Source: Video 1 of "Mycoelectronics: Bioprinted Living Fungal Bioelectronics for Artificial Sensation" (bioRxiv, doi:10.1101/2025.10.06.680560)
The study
The authors combine living mycelium of the fungus Benniella erionia, cultured on a nutrient gel, with soft electrodes made of laser-induced graphene (LIG), and test the combination as a living temperature sensor.

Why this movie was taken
It belongs to the basic description of the interface between fungus and electrode, before any heat tests. It is a single-view, colour optical recording; no fluorescent marker is mentioned and no heat treatment is stated. Printed labels read "Fungal block" (top left), "LIG electrode" (bottom left, on a dark area) and "100 x" (bottom right). A similar dark area lies on the right, with an unlabelled amber strip between the two. The species is not printed on the frames; B. erionia is the paper's model fungus. The frame interval, total duration and exact gel used here are not stated, and there is no clock or scale bar. Many frames in the file are repeats.

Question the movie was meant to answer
What, if anything, does the fungal material do near the electrodes over time, and where does any change occur relative to the electrode surfaces and the space between them?

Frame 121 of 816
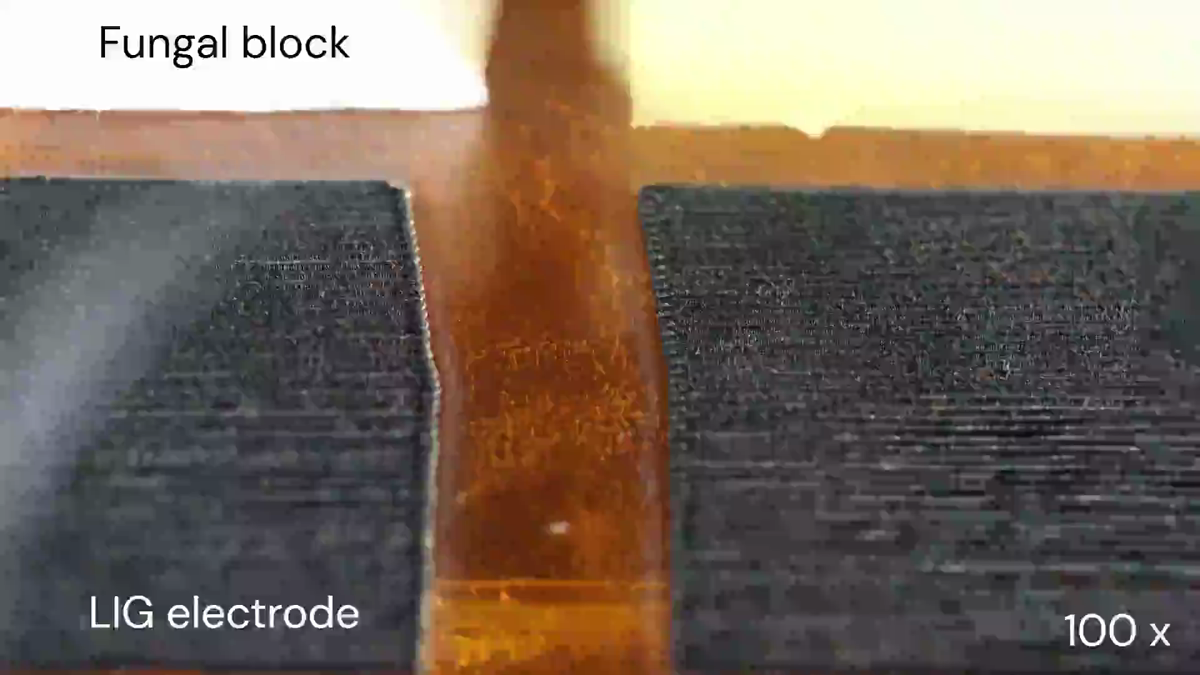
The living part of this system is a block of fungal mycelium, presumably *Benniella erionia* on nutrient gel, placed beside a pair of laser-induced graphene electrodes; the movie's title card calls its growth aerial mycelium. *Benniella* belongs to the Mortierellaceae, soil moulds whose hyphae lack regular cross walls (PMC6634985), so much of the cytoplasm is shared. In such fungi, turgor and vesicles delivering wall and membrane material to the tip drive growth, while the older mycelium supplies water and nutrients from behind. This lets a colony explore surfaces that offer no food. Ion fluxes across hyphal membranes can produce voltage changes outside the cells, which an electrode can record if hyphae or a moist, conducting film connects them to it; in a microelectrode study, activity rose and fell as mycelium overgrew the electrodes (PMC13743589).

The movie asks whether the fungus leaves its block, and whether it then colonises the graphene, the space between the electrodes, or both. At this point I see no colonisation. The block lies just beyond the electrode ends, its interior too bright to resolve hyphae, and the laser-ruled texture of both electrodes is still exposed, with no recognisable mat over it. One short pale projection hangs from the labelled block's edge and could be a first hypha. The amber strip is probably unconverted polyimide, the usual precursor of such graphene. Its fine bright flecks could be surface texture or sparse hyphae, and one frame cannot separate them.

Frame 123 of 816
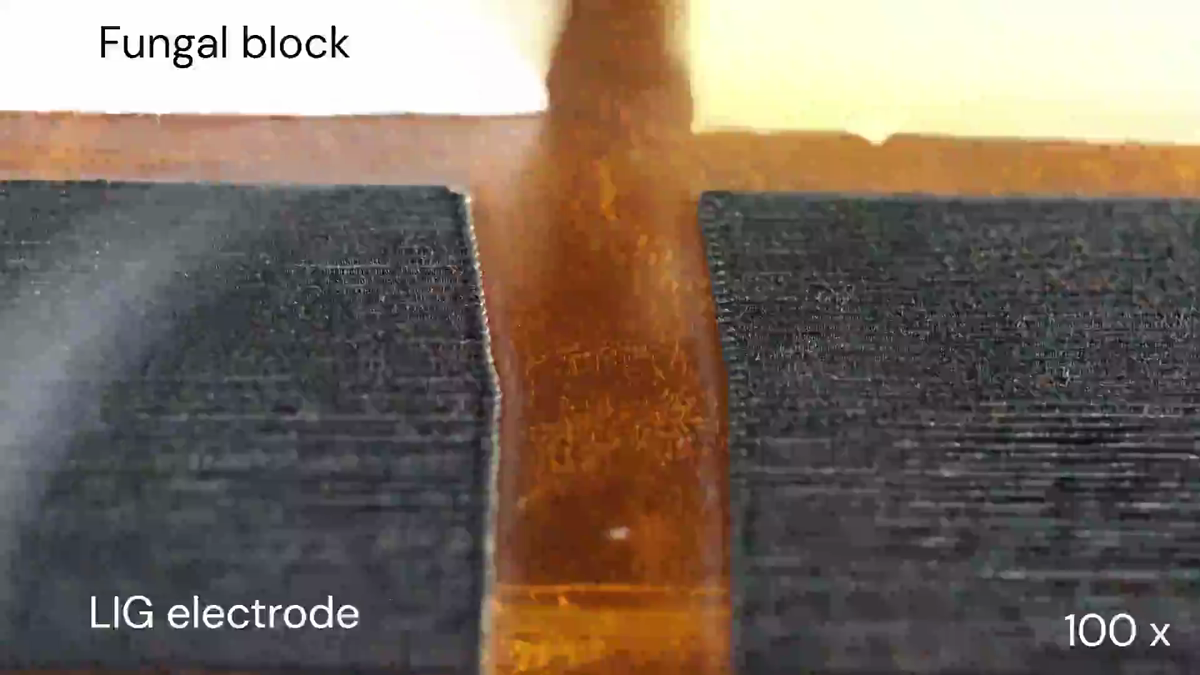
The fungus shows no detectable advance over this interval. Both block edges, both electrodes and the strip between them moved sideways together, keeping the same spacing, so the specimen shifted relative to the camera. Hyphal growth would instead extend the colony margin past a fixed electrode. Here both margins keep their distance from the graphene, and so do the short pale projection on the labelled block and the small point on the unlabelled bright area's edge. The projection moved with the block, so it is attached to it.

The fine flecks midway along the strip travelled with it in nearly the same pattern. They are therefore fixed to that surface, or just beneath it, rather than being reflections, but this fits both film texture and hyphae already lying there. Nearer the block, the bright patches changed shape slightly. Lighting probably explains that, because the haze over the labelled electrode did not follow the specimen's shift. Both electrodes still show their ruled texture, with no visible mat, so this pair of frames gives no evidence that the fungus has bridged or colonised the interface.

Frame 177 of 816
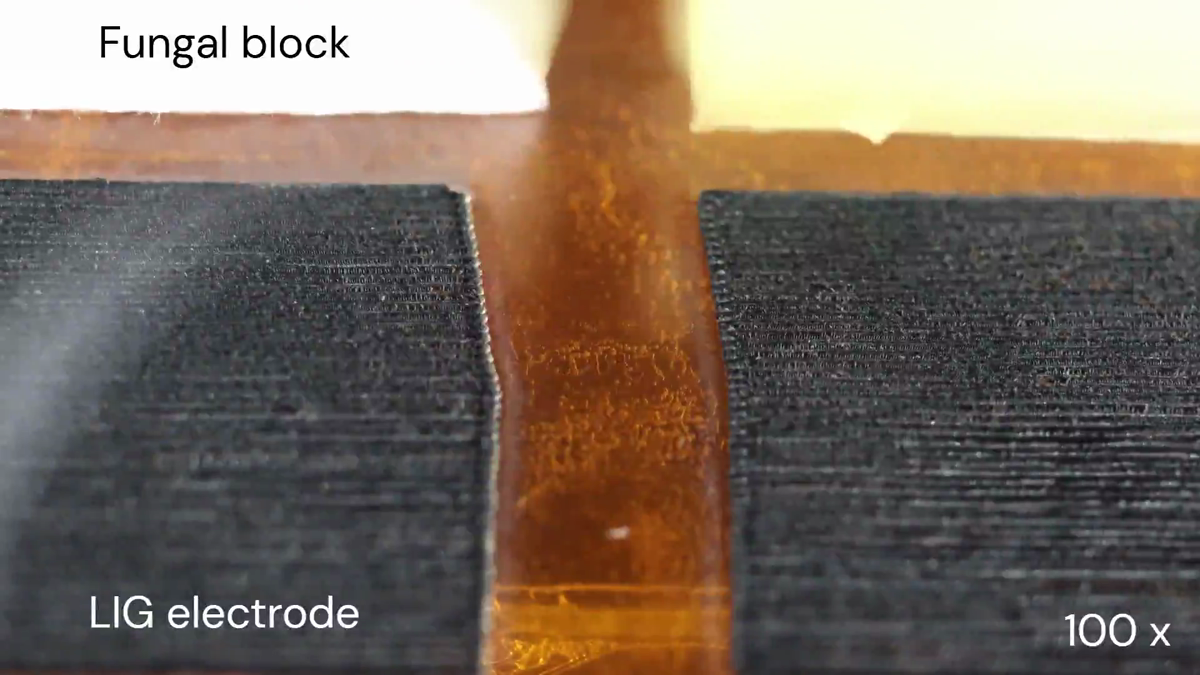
The mycelium has started to leave its block, on a very small scale. The short projection on the labelled block's margin lengthens slightly and forks, and a few more pale spurs appear beside it toward the outer side. The fork suggests a tip that has branched, although two hyphae leaving the same spot would look alike. These outgrowths cross well under a quarter of the gap, and nothing approaches the graphene. The unlabelled bright area shows no outgrowth, and its point keeps its shape and place.

Grain sharpens gradually across the graphene and amber strip alike while every landmark stays fixed. That is video compression recovering detail and helps thin hyphae to show, but it would not make one filament fork while others appear along only one margin. The sharper view also shows that the electrodes carry no dense mat, because their ruled lines are now clearer, although isolated hyphae could still be missed. The flecks in the strip keep their positions without extending or branching, which favours film texture. Compression may also explain the patch changes near the block that I attributed to lighting.

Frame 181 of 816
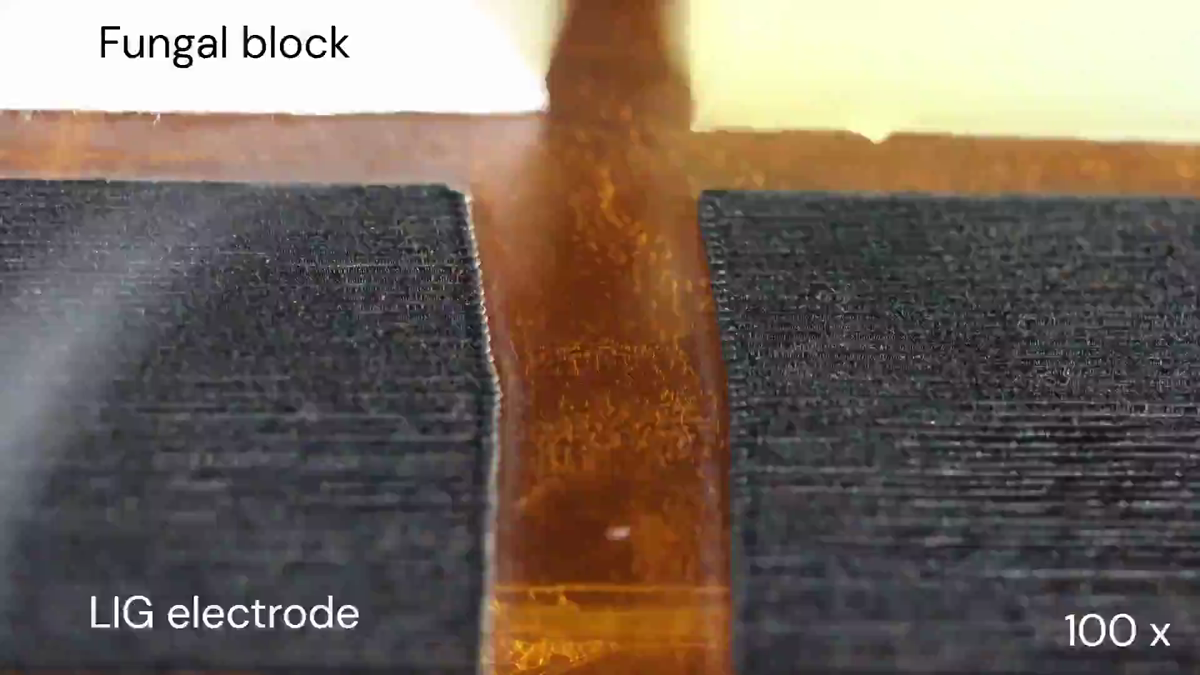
The young outgrowths on the labelled block hold their place in this short interval. The forked filament and its neighbouring spurs remain attached at the same points with the same reach. Texture on the electrodes and amber strip softens at the same time while every outline holds its position, so this is a loss of image detail from compression, not a film of hyphae or moisture spreading over the surfaces. The fork survives it, and in the similarly coarse opening frames the same filament was single. That supports real hyphal growth since then rather than a gain in sharpness.

Most of the gap is still open and no filament has crossed onto graphene. The flecks in the strip blur in place, without extending or branching. On the unlabelled bright area, the small point toward the graphene has not lengthened, so it is more likely an irregularity of the edge, perhaps from cutting the gel, than an advancing hyphal front. Its fungal content is also unconfirmed, since only the other bright area is labelled as a fungal block.

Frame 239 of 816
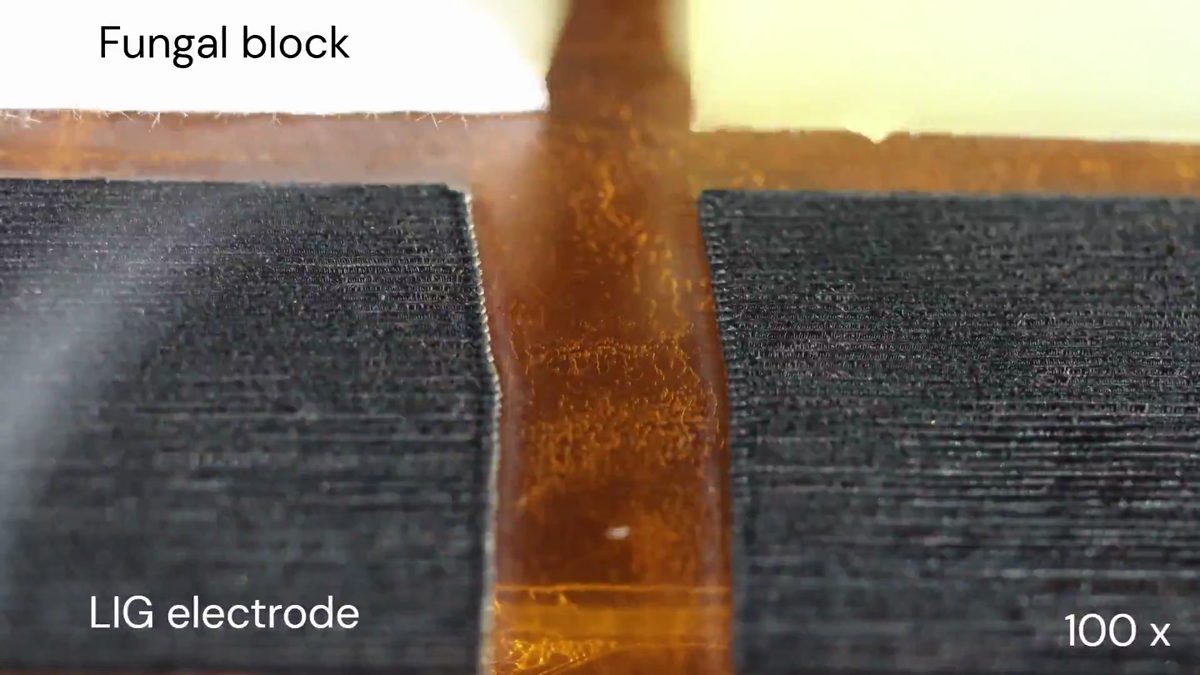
The mycelium's first few outgrowths have become a scattered fringe. Fine pale hyphae now project from the labelled block's margin into the gap before its electrode. The forked pioneer and its neighbours lengthen, and new hyphae emerge at separate points along the edge, most densely toward the outer side but also nearer the strip. Sharper video may help reveal them, but cannot readily explain progressive extension from one margin while nearby landmarks stay fixed.

The splayed, patchy front suggests that individual tips are exploring independently, probably driven by turgor and wall delivery and fed from the gel behind. The longest cross only about a quarter of the gap, and none reaches graphene. It is unclear whether they follow the surface or rise above it, although the title card describes aerial mycelium. The unlabelled bright area produces no comparable fringe and its point is unchanged, consistent with a cut edge.

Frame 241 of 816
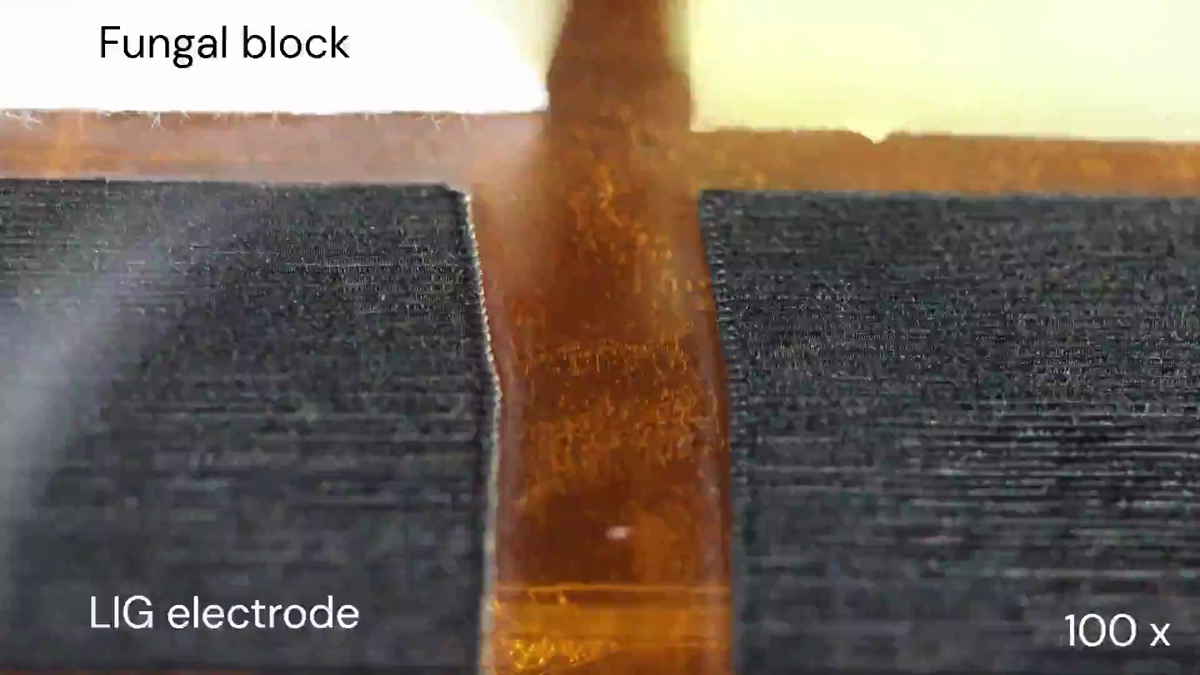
The young hyphal fringe holds its position over these two frames, with no extension I can measure. The filaments still project from the same points along the labelled block's margin, concentrated toward its outer side, and the gap between their tips and the graphene remains open. Their persistence through a loss of image detail supports reading them as real outgrowths rather than compression grain, although their fine ends are now too blurred to judge small growth or branching.

The electrode's surface texture softens across its whole face at once, with no front leading back to the hyphae, so this is compression and not mycelium or moisture spreading over the graphene. The pale haze there also keeps its place. Such a brief pause doesn't show that the tips have stopped. If the printed "100 x" is the playback speed, which is likely, two frames cover only seconds, too little for hyphal growth to show here. The unlabelled bright area still produces no fringe.

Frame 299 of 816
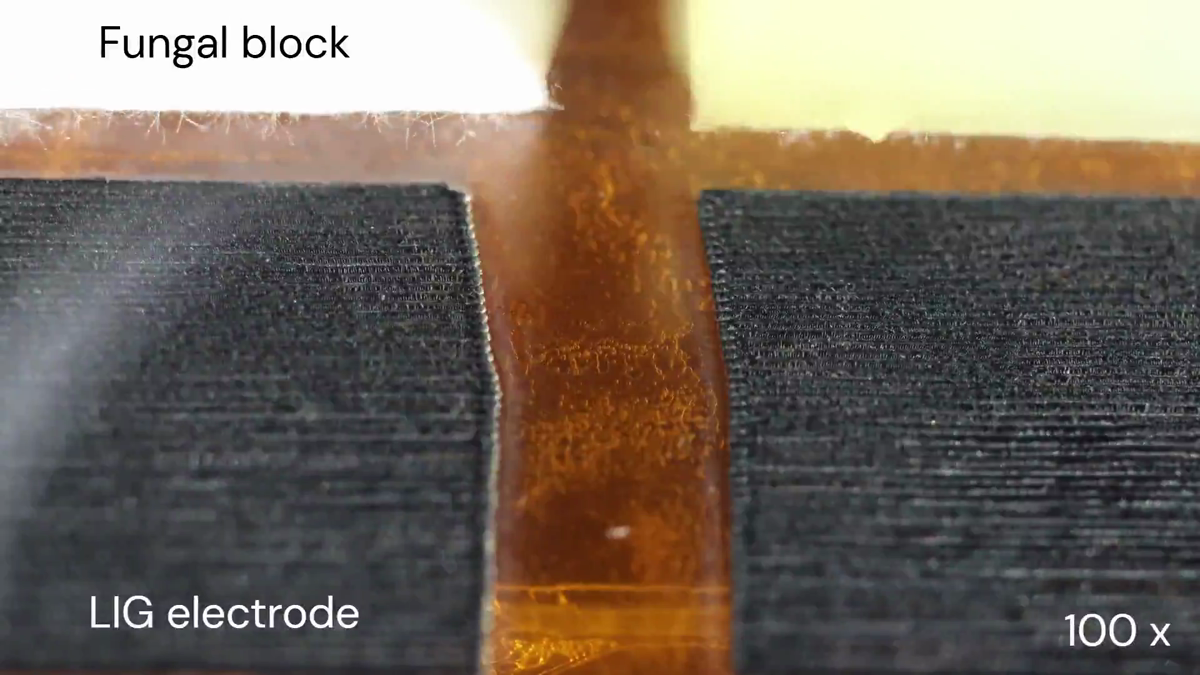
The mycelium is now growing steadily into the gap. Hyphae along the labelled block's margin lengthen gradually, and new ones emerge between them and further along toward the strip, with a few fine projections at the block's inner corner. The longest now cross about half of the gap, slightly more toward the outer side, while block and electrode stay fixed, so the stillness in my last note was just too short an interval to show growth.

Several filaments now look forked or splayed. Branching would multiply the growing tips, each needing its own supply of wall material, and would turn scattered pioneers into a denser front. Some forks, though, may be separate hyphae overlapping. Growth over this nutrient-poor gap is probably still fed by the gel behind.

The unlabelled bright area has begun to grow too. Small pale tufts emerge from its margin on both sides of its point and enlarge during this interval, so it is probably a second block of living mycelium, starting later than the first. No hypha visibly touches graphene on either side, so a hyphal bridge isn't established here.

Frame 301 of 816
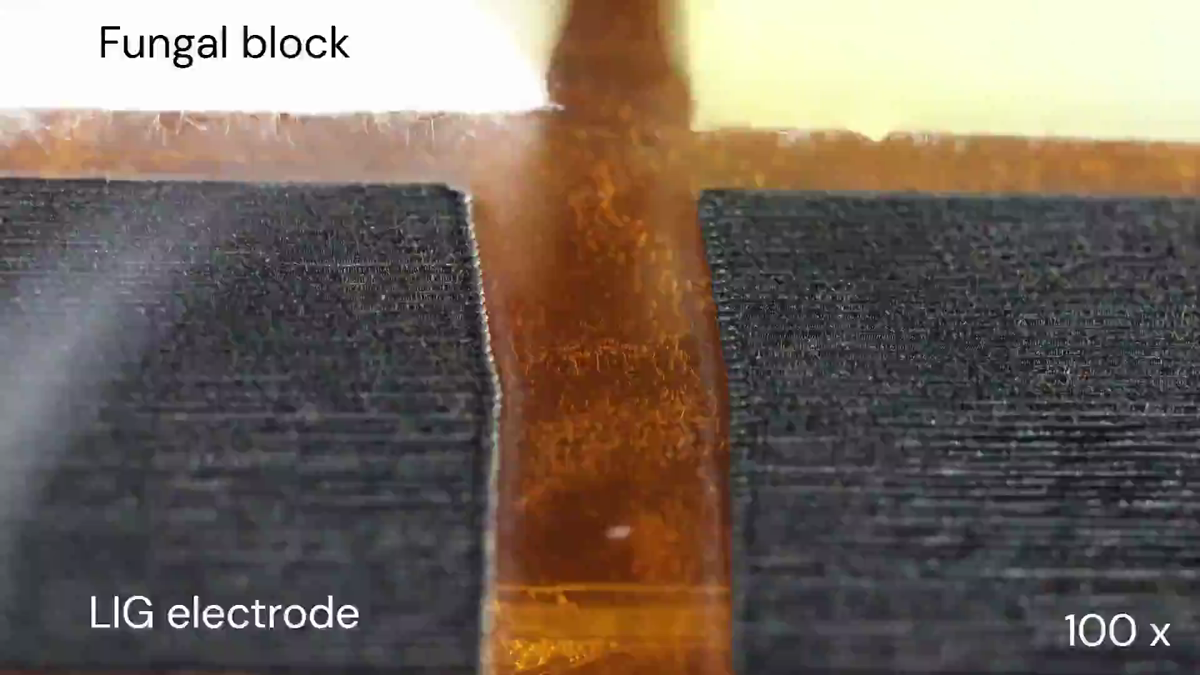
The hyphal fringe made no measurable advance over these two frames. The same forked and splayed filaments still leave the labelled block at the same points, and open space remains between their tips and the graphene. Their finest ends fade together as compression removes detail across the whole scene, so the hyphae haven't retracted or collapsed. For the same reason, I can't yet say whether the forks are true branches or hyphae crossing.

The pale growth stays densest toward the outer side. That patch probably marks the best-established part of the front, though glare from the block adds to its brightness.

The new tufts on the unlabelled block persist on both sides of its point, blurred but in the same places. Surviving this loss of detail supports reading them as real outgrowth, and so as living mycelium in that block too. No mycelial bridge to either electrode is visible.

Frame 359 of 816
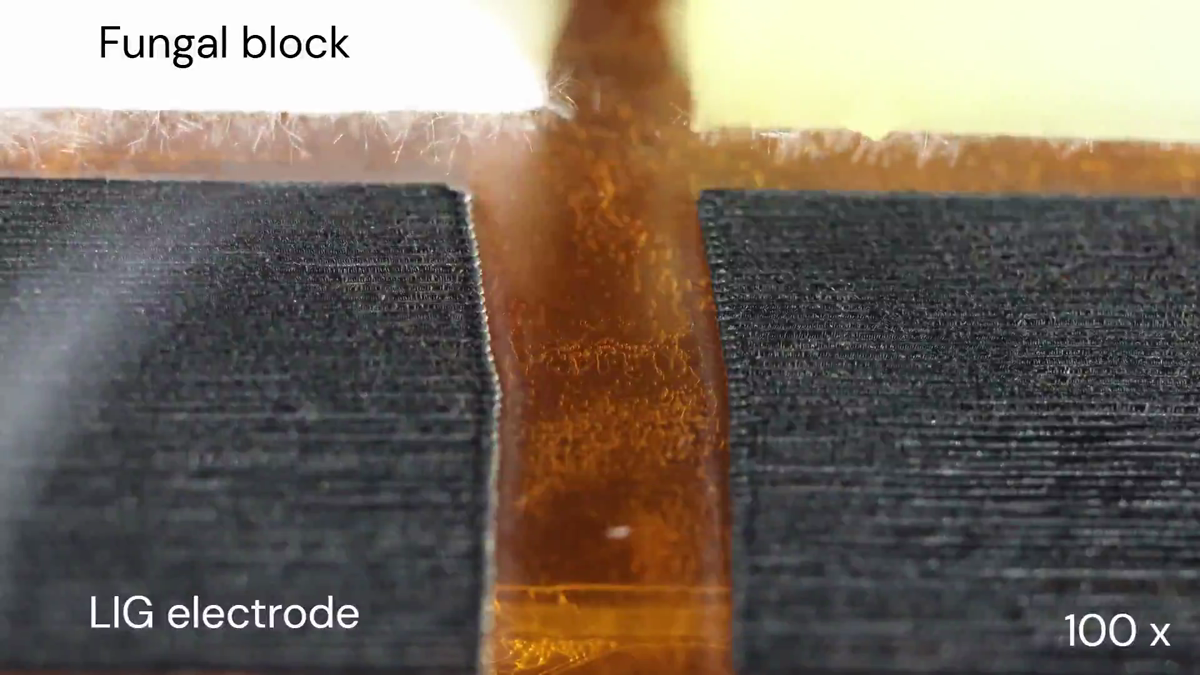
The mycelium is extending and filling in its front. Hyphae along the labelled block lengthen steadily and new ones fill the spaces between them, so the inner half of this margin, sparse before, now carries a nearly continuous fringe. Several tips have crossed about three-quarters of the gap or more, and one near the electrode's inner corner spans almost nine-tenths. Several forks persist and their arms lengthen, which favours true branching, though some overlap remains likely. At the block's inner corner a tuft fans out over the strip in several directions, including away from the graphene. That looks like general exploration from an exposed edge rather than attraction to the electrode.

The unlabelled block's tufts lengthen into short filaments on both sides of its point, and new ones appear further along its edge and at its corner facing the strip. Its later, shorter outgrowth may reflect less or younger mycelium near that edge. I see no hypha contacting either electrode, and the strip's flecks remain unchanged, further favouring film texture.

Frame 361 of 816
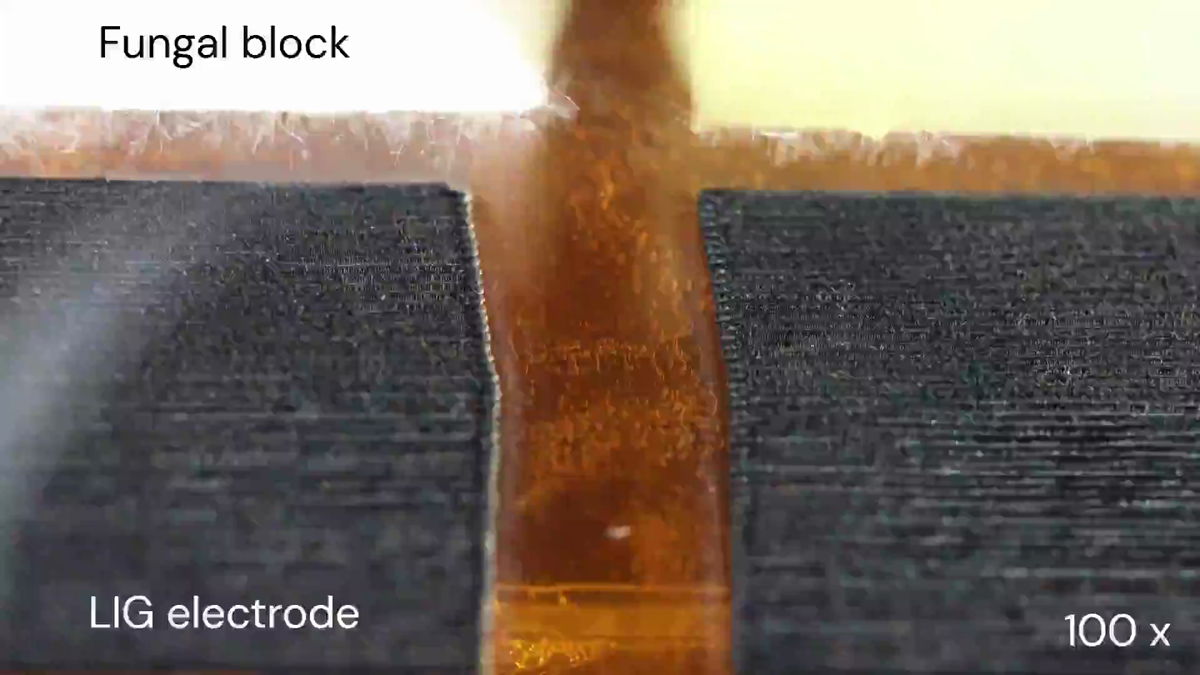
The mycelium made no measurable advance over these two frames. Hyphae still fringe the labelled block's margin at the same points, the tuft at its inner corner still reaches over the strip, and a narrow open space remains before the graphene. The finest arms fade along with the electrode texture as compression removes detail, so the hyphae haven't collapsed and their branching can't be judged further here.

The short filaments on the unlabelled block also persist on both sides of its point. They have now survived two such losses of detail while growing longer in between, which makes living mycelium in both blocks nearly certain.

The labelled electrode's haze keeps its place and the graphene softens without a front leading back to the hyphae, so there is no sign of colonisation or a completed bridge.

